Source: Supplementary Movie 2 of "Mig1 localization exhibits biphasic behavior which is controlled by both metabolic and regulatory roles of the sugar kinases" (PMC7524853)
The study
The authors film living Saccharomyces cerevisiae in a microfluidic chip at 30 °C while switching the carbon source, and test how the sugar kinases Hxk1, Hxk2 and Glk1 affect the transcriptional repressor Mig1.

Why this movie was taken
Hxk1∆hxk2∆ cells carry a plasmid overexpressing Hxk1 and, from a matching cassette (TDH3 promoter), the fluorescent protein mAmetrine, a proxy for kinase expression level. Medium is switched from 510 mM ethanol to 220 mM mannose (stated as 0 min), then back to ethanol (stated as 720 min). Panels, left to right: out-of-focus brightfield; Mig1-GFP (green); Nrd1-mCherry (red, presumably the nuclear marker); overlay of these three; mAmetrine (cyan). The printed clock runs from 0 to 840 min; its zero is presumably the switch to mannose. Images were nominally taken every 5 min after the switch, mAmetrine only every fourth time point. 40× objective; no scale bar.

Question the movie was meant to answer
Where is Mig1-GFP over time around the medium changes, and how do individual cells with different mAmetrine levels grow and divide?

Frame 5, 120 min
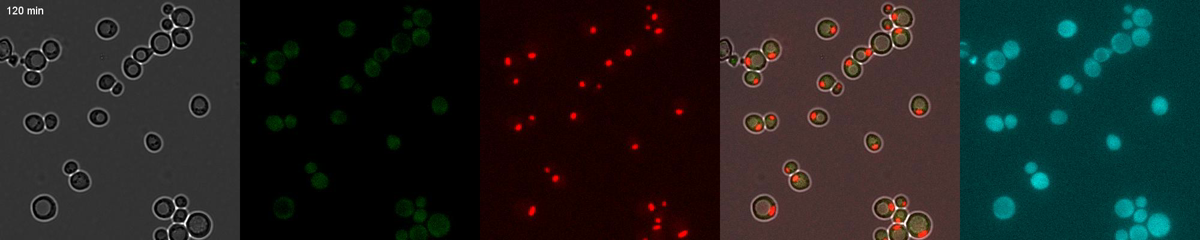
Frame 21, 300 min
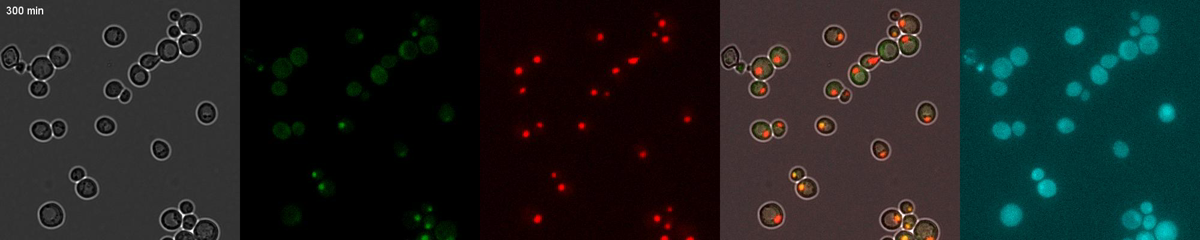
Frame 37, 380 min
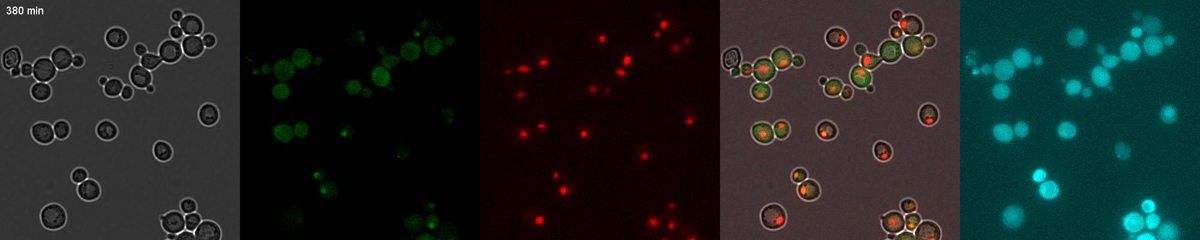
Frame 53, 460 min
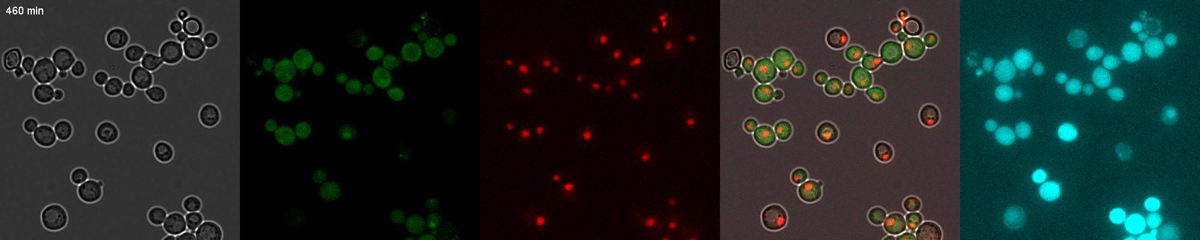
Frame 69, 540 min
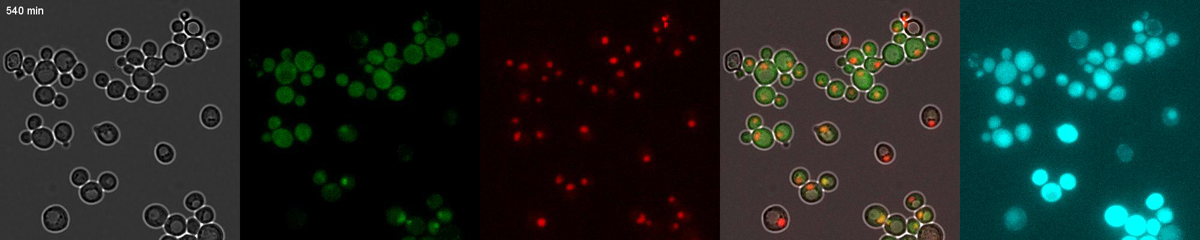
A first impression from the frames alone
Cells that fail on mannose lose two fluorescent proteins but keep compact Nrd1-mCherry, although most were not low kinase expressers. Seen: after mannose takes effect these cells fade in mAmetrine and Mig1-GFP together, keep a compact Nrd1 spot and never bud. Three of the four were as bright as or brighter than most growing cells beforehand. Known: mCherry tolerates acid better than GFP, and some yeast fail at sugar start-up when upper glycolysis outruns the lower part. Inference: mannose phosphorylation may drain ATP and acidify the cytosol in these cells. A low Hxk1 dose is an unlikely cause. Leakage or reduced synthesis remain possible, because the fading is gradual.

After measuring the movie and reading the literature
Yeast that stall on mannose slowly fade
After a switch to mannose, nine tracked sugar-kinase-overexpressing yeast cells in two movies slowly lost two fluorescent proteins over hours, in the four first-noted cells while the nuclear marker stayed compact for a time; this happens in a failure to grow that the authors already report, and the cause of the fading was not tested.

What is untested comes first: these movies carry no pH or ATP sensor, no viability dye and no ethanol-only control, so the cause of the fading cannot be decided.

The observation is real. After mannose arrives at frame 9 of Movie 2, 4 of 4 named cells fade and do not bud while neighbours brighten. By frame 53 mAmetrine was at 0.52-0.92 and Mig1-GFP at 0.31-0.44 of their starting levels, while Nrd1-mCherry kept 0.75-0.98. The marker later declines. A fifth cell in the same field and four in Movie 3 also fade, nine tracked cells in all.

The first reader proposed acidification. In the comparable tps1 mutant it is rapid and lasting, yet mAmetrine had not fallen 20 min after the switch in 8 of 9 failing cells, and GFP faded faster than mAmetrine in all four Movie 2 cells fitted. This speaks against quenching without excluding it: one failing cell lost 21% of its GFP in those 20 min, some growing cells brightened in mAmetrine at that moment, which might hide dimming, and display floors affect the rates. A simpler reading is that replacement stops. This mAmetrine carries a destabilising tail. But the loss is slow for such a protein, and bleaching at the rate suggested before the switch could account for the GFP loss alone.

The dose remark holds in this field: failing cells were no dimmer beforehand (5 v 9, p=0.44), too few to exclude a dose effect. The paper reports the arrest and death, links them to kinase expression above a threshold and compares them with tps1 mutants. Its mAmetrine average comes from 240-480 min after the switch, when the failing cells here had already faded; whether that matters for its threshold plot, S5, is unknown because S5 was not among the files.

A further event was not found in the text I read. In 3 of 9 failing cells Nrd1-mCherry spread from nucleus to whole cell within one 5-min frame and stayed inside. One of the three did so at the return to ethanol; a different cell lost most of its red instead. A nuclear barrier failing before the plasma membrane is a possible reading, not a demonstrated one.

Overall this adds detail to a reported kind of failure (nearest: the source paper, then PMC5349229 and PMC7593968). Deciding tests: a ratiometric pH sensor, a translation block in healthy cells, reduced illumination and a viability dye.

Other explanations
1. ATP drain and cytosolic acidification dimming both proteins (the first reader's): about 25% as main cause of fading; low pH as an accompanying state is plausible and untested. FOR: tps1 cells acidify fast and lastingly on glucose (PMC7593968); imbalanced cells have low pH (PMC5349229); and GFP did fall early in some failing cells: F3 whole-cell mean to 0.79 at 20 min, F2 to 0.90, H1, H2 and H4 medians to about 0.79, 0.71, 0.84 (medians also fall with nuclear import). AGAINST: mAmetrine did not fall at 20 min in 8 of 9; growing cells show early GFP falls too (K3 median 31 to 20, G7 and G9 whole-cell mean lower). WEAKNESSES of that evidence: some growing cells jump in mAmetrine at the same time (G3, G8, K1, K5 x1.2-1.8), so a brightening at the switch could hide partial dimming; and the different fading rates may partly reflect a mAmetrine autofluorescence/glow floor and the GFP display cutting off below 200 AU.
2. Plasma-membrane leakage as the general cause: about 10%. FOR: F5 (1 of 9) loses about 60% of its red in one frame, 38-39, then changes in brightfield. AGAINST: in F2, H1 and H2 (3 of 9) released Nrd1-mCherry stays in the cell.
3. Focus or display artefact: about 3%; neighbours brighten in the same frames and the Nrd1 spot stays sharp.
4. Too little Hxk1: about 2%; failing cells were not dimmer beforehand, and empty-vector cells are reported viable.
Residual mAmetrine in a round patch away from the nucleus is clear in 1 of 4 cells (F2), weak in F4, absent in F1 and F3. If vacuolar it fits poorly with quenching, but its identity is inferred.

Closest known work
Nearest: PMC7524853 (source, opened in passages): the same cells, failure to divide and death on mannose, tps1-like cause proposed. Left as new: the time course of fading and the late Nrd1 release, neither found in the text read.
PMC5349229 (opened, passages): glycolysis start-up gives growing and non-growing subpopulations told apart by pHluorin; 7% of wild type fail. Differs: glucose, tps1 deletion, real pH sensor.
PMC7593968 (opened, passages): tps1 deletion on glucose acidifies permanently, cured by hxk2 deletion. Differs: no kinase overexpression or mannose.
PMC7259636 (opened, passages): a few tps1 deletion cells grow on glucose; no fading protein.
PMC7815144 (abstract only): theory of glycolytic imbalance.

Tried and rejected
- Pre-switch mAmetrine as a predictor of failure: no separation in Movie 2 (5 v 9, p=0.44) or Movie 3 (4 v 5, p=0.19; failing cells tend higher); too few cells to exclude a dose effect.
- Prompt GFP dip shared by failing cells: not shared, though F3 falls 21% in 20 min.
- Green as bleed-through of mAmetrine (same emission filter): not dominant, G9 has saturated mAmetrine with low green.
- Mig1-GFP entry as a sign that failing cells sensed mannose: rises in 4 of 5 (F1, F3, F4, F5), flat in F2.
- Cell radius from the brightfield ring: unreliable, not used.
- Automatic screen for sudden Nrd1 loss: also flags growing cells through division and tracking slips; only viewed events are kept.
- G10 dropped and late F5 values not used, because the tracks drift.

